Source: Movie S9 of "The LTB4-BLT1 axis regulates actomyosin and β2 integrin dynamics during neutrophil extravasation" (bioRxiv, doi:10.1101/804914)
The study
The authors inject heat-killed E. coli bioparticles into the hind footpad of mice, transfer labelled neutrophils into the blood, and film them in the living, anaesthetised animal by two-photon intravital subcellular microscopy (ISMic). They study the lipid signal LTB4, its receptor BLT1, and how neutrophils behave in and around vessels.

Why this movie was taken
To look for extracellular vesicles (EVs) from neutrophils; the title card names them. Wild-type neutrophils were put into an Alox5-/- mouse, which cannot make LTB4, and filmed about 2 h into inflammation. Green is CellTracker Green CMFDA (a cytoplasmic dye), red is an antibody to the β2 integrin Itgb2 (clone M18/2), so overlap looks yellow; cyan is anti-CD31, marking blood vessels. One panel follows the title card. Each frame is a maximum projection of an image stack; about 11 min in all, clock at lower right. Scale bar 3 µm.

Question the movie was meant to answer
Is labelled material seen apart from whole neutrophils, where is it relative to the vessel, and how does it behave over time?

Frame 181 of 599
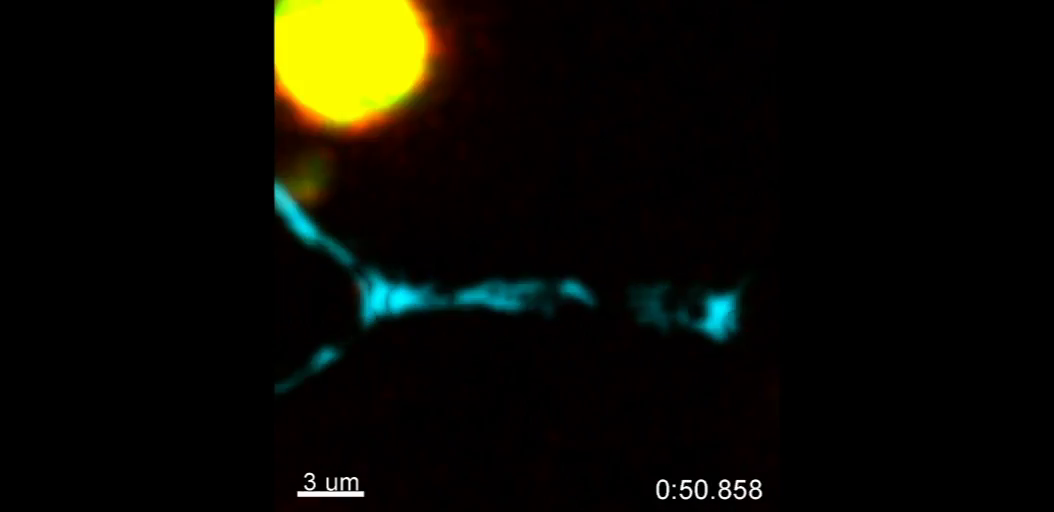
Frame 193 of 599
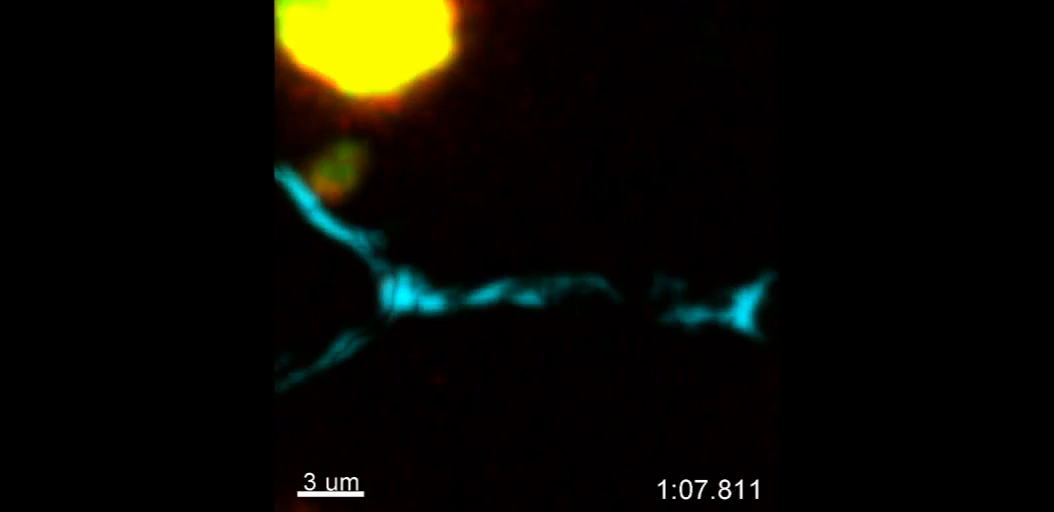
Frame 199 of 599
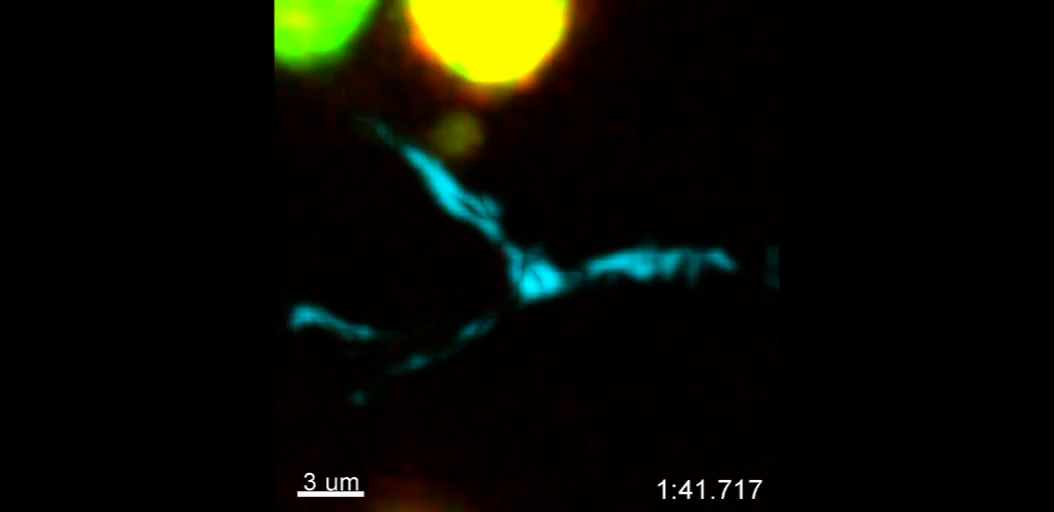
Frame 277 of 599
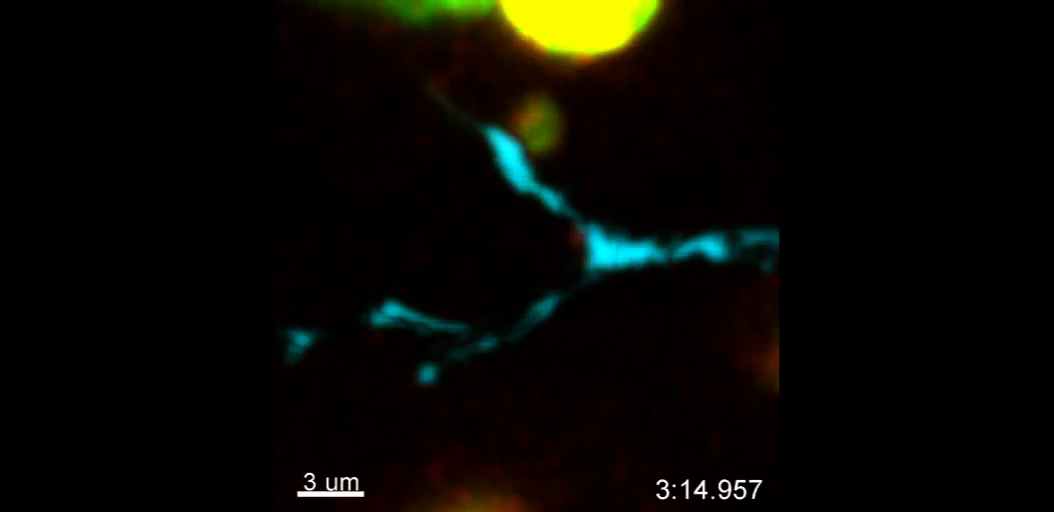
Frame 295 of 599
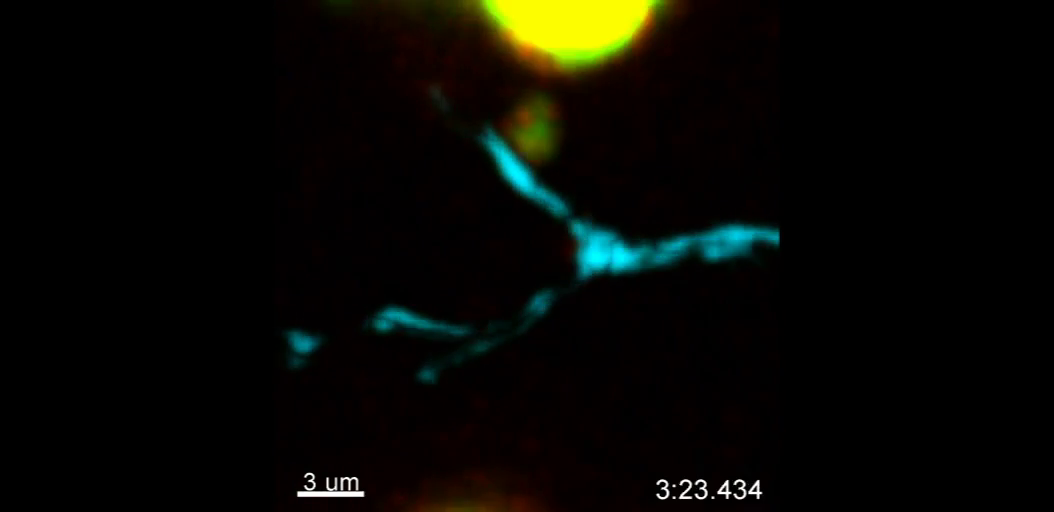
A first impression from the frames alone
Three donor-labelled bodies accumulate and persist, all beside CD31-rich junctions. Seen: one body carrying CMFDA and Itgb2 is present from 0:51, a second joins it from 5:05, and a third settles on the lower arm by 5:47. All three last to the end of the recording, about 5-10 min, while whole neutrophils beside them come and go. Each stays against or within 1-2 µm of a CD31 line. No comparable sharp body stays in the wide CD31-poor areas between the arms. Inference: junctional borders, rather than the whole endothelial surface, may retain neutrophil vesicles or fragments, so a marked spot on the vessel outlasts the cell that made it. If the bodies carried LTB4 machinery, they could mark later recruitment sites, but the movie does not report LTB4. The width (about 1.5-2.4 µm) fits very large vesicles, tail fragments or cytoplasts. Three bodies in one field cannot establish a rule.

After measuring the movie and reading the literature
Neutrophil fragments cling to vessel wall for minutes
Three micrometre-sized pieces of transferred neutrophils stay along one vessel's edge for 5 to 10 minutes, but the paper already arrows such pieces as vesicles tethered to the wall, and they show no preference for CD31-rich spots.

The test that the junction claim most needs, a junction marker separate from the vessel outline with 3D distances over many fields, cannot be run on this movie. The nearest test that can be run came out against it: none of the three bodies sits beside clearly bright CD31 (nearest-wall CD31 at the 56th, 7th and 39th percentile).

The pieces themselves are real. After leaving out repeated frames and correcting a 13 µm drift, three of three round bodies carrying both the cytoplasmic dye and the Itgb2 antibody last to the end, for about 9.9, 5.5 and 4.9 minutes. They measure 1.9, 1.6 and 1.4 µm and lie a median 1.1, 1.6 and 0.9 µm from visible CD31. Bodies 1 and 3 stay within 2 µm at 63 of 63 and 35 of 36 points, but body 2 at only 29 of 40. All shift by 2-3 µm and dim. At least five other small bodies beside the wall appear at one time point only, so being there does not mean being held. The second body seems to emerge from the first, but signal and area rise when it appears, favouring arrival.

The first reader took the space between the arms for CD31-poor endothelium. The authors label it perivascular tissue, with the arms as the vessel boundary, and their thin-slice views show CD31 as wall outlines. The movie agrees: donor cells come and go on the flanks while the wedge stays empty for eight minutes, until one slow, elongated cell enters. Within the flanks, 13-15% of positions fall within 1.5 µm of CD31, so the bodies do lie close to the wall. That is attachment to the wall, not a choice of junctions.

The finding is largely in print. Fig 5C arrows three bodies in this arrangement, Fig 5D gives matching sizes, the text describes rolling and tethering, Fig S4 draws EVs attached to the wall even without LTB4-BLT1, and the discussion calls them possible beacons. Another group saw adherent and rolling neutrophil vesicles in endotoxemic mice. One similar body persists in the Alox5-/- panel of Movie S6; it was not seen in sampled frames of S5, and S8 cannot resolve it.

Seen: three bodies, their dwell times and closeness to CD31, in one field. Untested: what holds them, which side of the wall they are on, whether they are vesicles, and any effect on recruitment. Best reading: wall-tethered neutrophil vesicles or fragments (about 80%); out-of-plane tails about 10%. What remains new is only the timing and distances of three bodies.

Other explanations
1. Selective retention at junctions (first reader), about 5%. Tests needed: a junction marker distinct from the wall outline and 3D distances over many fields; neither can be run here. The nearest runnable test came out against it: 0 of 3 bodies sit at clearly bright CD31. Closeness to CD31 alone (16-21% of random points within 1.5 µm; flanks only, 13-15%) is equally expected of anything stuck to the wall; n = 3, two adjacent.
2. Tails or parts of cells out of plane, about 10%. FOR: projection; large cells just above bodies 1 and 2. AGAINST: round outline, no visible stalk, survival after those cells leave the frame around frames 344-404. Decisive z-stacks are unavailable.
3. Cytoplasts, apoptotic fragments or material taken up by wall cells: not separable by these labels.
4. Body 2 split from body 1. FOR: two-lobed at 356. AGAINST: with one fixed mask, red/green sum goes from 109/143 (frame 350) to 159-209/188-244 (368-404), area about 4.2-5 to about 7 µm2, favouring arrival; a stacked body could be hidden by projection.
5. Repeat or display artefact: excluded, 36-63 displayed points per body.

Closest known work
Nearest opened: the source preprint 10.1101/804914 (same bodies, wall location, beacon idea). Left as new: only the dwell times and CD31 distances of three bodies.
PMC10897202 (passages opened): neutrophil EVs adhering to or rolling along vessel walls in endotoxemic mice, most stationary in liver. Same behaviour; different tissue, stimulus and label; no junction mapping in the passages read.
PMC10431918 (passages opened): delayed uropod detachment at the outer vessel wall; bears on the tail rival.
PMC11251984 (listing only): neutrophil migrasomes. PMC8437435 (listing only): junctional exit hotspots for whole cells. Hyun 2012 seen only as cited.

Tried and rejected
Phase correlation failed with a version error, replaced by chained cross-correlation. Unequal masks in the first splitting test, redone with one fixed mask. The whole-field null includes extravascular tissue, so it was repeated on the flanks only; it still tests closeness to the wall, not junctions. The wedge polygon is hand-drawn and supporting only; the same measure detects the late cell inside it. Itgb2 loss over time not claimed. The earlier suggestion that persistence without LTB4 is an addition was withdrawn after opening Fig S4.

